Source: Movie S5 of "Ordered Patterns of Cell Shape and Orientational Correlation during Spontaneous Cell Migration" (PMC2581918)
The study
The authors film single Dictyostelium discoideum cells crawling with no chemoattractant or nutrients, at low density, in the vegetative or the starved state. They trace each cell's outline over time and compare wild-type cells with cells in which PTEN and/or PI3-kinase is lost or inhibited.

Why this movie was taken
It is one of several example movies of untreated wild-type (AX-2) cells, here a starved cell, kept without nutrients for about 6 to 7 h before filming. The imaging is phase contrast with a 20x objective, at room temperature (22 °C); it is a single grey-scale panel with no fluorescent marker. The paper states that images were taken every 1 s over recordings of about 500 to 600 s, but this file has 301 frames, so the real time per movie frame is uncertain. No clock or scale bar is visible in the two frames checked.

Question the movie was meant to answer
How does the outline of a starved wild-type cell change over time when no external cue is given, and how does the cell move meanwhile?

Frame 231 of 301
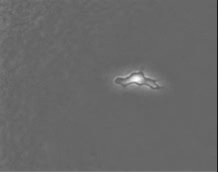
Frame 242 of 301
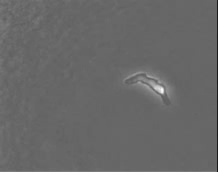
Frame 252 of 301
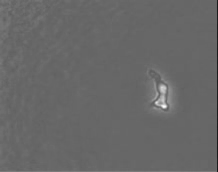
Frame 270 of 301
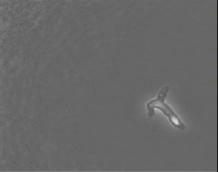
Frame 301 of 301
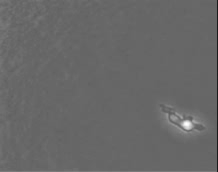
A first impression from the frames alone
A losing pseudopod stays in place and is recycled into the cell's rear. From about 258 to 275 the losing branch keeps nearly the same place on the substrate while the old tail swings round toward the other side and the winning branch lengthens. It starts shortening only afterwards, and by 292-301 the rear ends in two prongs, tail plus former pseudopod. A failed front branch may therefore serve as a temporary rear anchor and then join the tail, so that the fork converts part of the front into rear rather than simply erasing it. The positions and the double rear are seen; the anchoring and the rear identity are inferred.

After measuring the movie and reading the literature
Losing front branch stays put, becomes rear prong
When this crawling amoeba's front forks, the losing branch stops on the surface while the rest of the cell moves on, so it ends up beside the tail and is pulled in, much like the "walking" already described for these cells.

What these movies cannot show comes first: without a contact image, force map or marker, neither anchoring nor a change from front to rear identity can be tested.

A starved Dictyostelium cell forks its front near the end of Movie S5. The first reader said that the losing branch stays in place while the old tail swings, then shortens and forms a second rear prong. That is what happens. The background does not drift. Between frames 258 and 278 the losing tip moved 1.7 px net, while the old tail moved 23.5, the winner 15.0 and the centroid 15.8 px. It was then pulled 10.2 px toward the body, and by frames 297-301 it lay beside the tail. Two details need softening: the loser shortens slowly from about frame 270, and the winner has nearly stopped by then.

I tracked four branches in two cells. The tip stayed while the centroid moved in 3 of 4. The exception is an earlier branch in the same movie (frames 182-228), which travelled with the body. Three of 4 ended beside the tail; the exception, in Movie S6, held still for about 22 frames and was then resorbed. Only 2 of 4 did both, and one of those was already present when its movie began. The vegetative, mutant and inhibitor movies opened cannot serve as controls, because those cells are rounded or hardly move.

The simplest explanation is that a stopped pseudopod adheres and the body passes it; its rear position is then geometry. Adhesion is inferred.

This is established. The source paper says branches running from front to rear imply that some lamellipodia adhere and stay fixed (Fig 2A). Its Fig S5 rotating cell matches by eye the path and shape map I computed from this movie, at about 1 s per frame, so the event is probably plotted there without comment. Van Haastert measured tips that stop and are retracted in the rear about a minute later (PMC3212573); ours takes about 30-40 s, somewhat faster. Driscoll and colleagues showed by contact imaging that such stationary projections touch the surface (PMC3305346).

What is left as new is only a clear example in which the loser of a long fork lies beside the tail. Whether it carries load or changes identity first remains open. The observation is real, its core is known, and interest is low.

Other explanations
1. Passive loser, not anchored, still only because little pulls on it. For: no contact data; main f182-194 moved with the body. Against: still within 2 px net in 3 of 4 branches while the centroid moved 6.5-15.8 px. About 15%, not excluded.
2. Active switch of molecular identity from front to rear before shortening. Test needed: PTEN, myosin II, Ras or PIP3 reporter in a losing branch. Not possible here; Fig 6C/D shows PTEN at the rear and F-actin at the front only in non-forked cells. Cannot tell.
3. Load-bearing anchor that lets the tail swing. Test needed: traction force. Cannot tell.
4. Stage drift: excluded.

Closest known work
PMC3212573 (opened, passages), nearest: wild-type pseudopod tips stop relative to the substrate, become stationary "foots", are in the rear after about 1 minute and are retracted. Same process; differs in describing side bumps, mostly from successful pseudopods, not the long loser of a fork.
PMC3305346 (opened, passages): protrusions stop on surface contact and stay while the cell passes; contact shown by internal reflection.
PMC2581918 (source, opened): fixed lamellipodia passing front to rear.
PMC7425996 (opened, passages): adhesion and pseudopod lifetime; mechanism only.
PMC2668753, PMC2920832 (not opened; abstracts): pseudopod splitting.
Left as new: only the explicit example of a long fork loser lying beside the tail, with no new mechanism shown.

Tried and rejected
Fixed-threshold outlines missed thin dark prongs; replaced by a local dark-edge tip tracker, checked on overlays. Drift and duplicates excluded. Rejected: main f182-228 as a repeat of the still tip, since it moved with or more than the centroid. Rejected: "losers always become rear" (S6 f122-126). Rejected: 2 s per frame, since Fig S5 alignment favours about 1 s. Tracker jumps at window edges (S6 tail f26-30, loser f44; S6 f124-126) were not used as positions. Mutant and inhibitor movies rejected as controls.

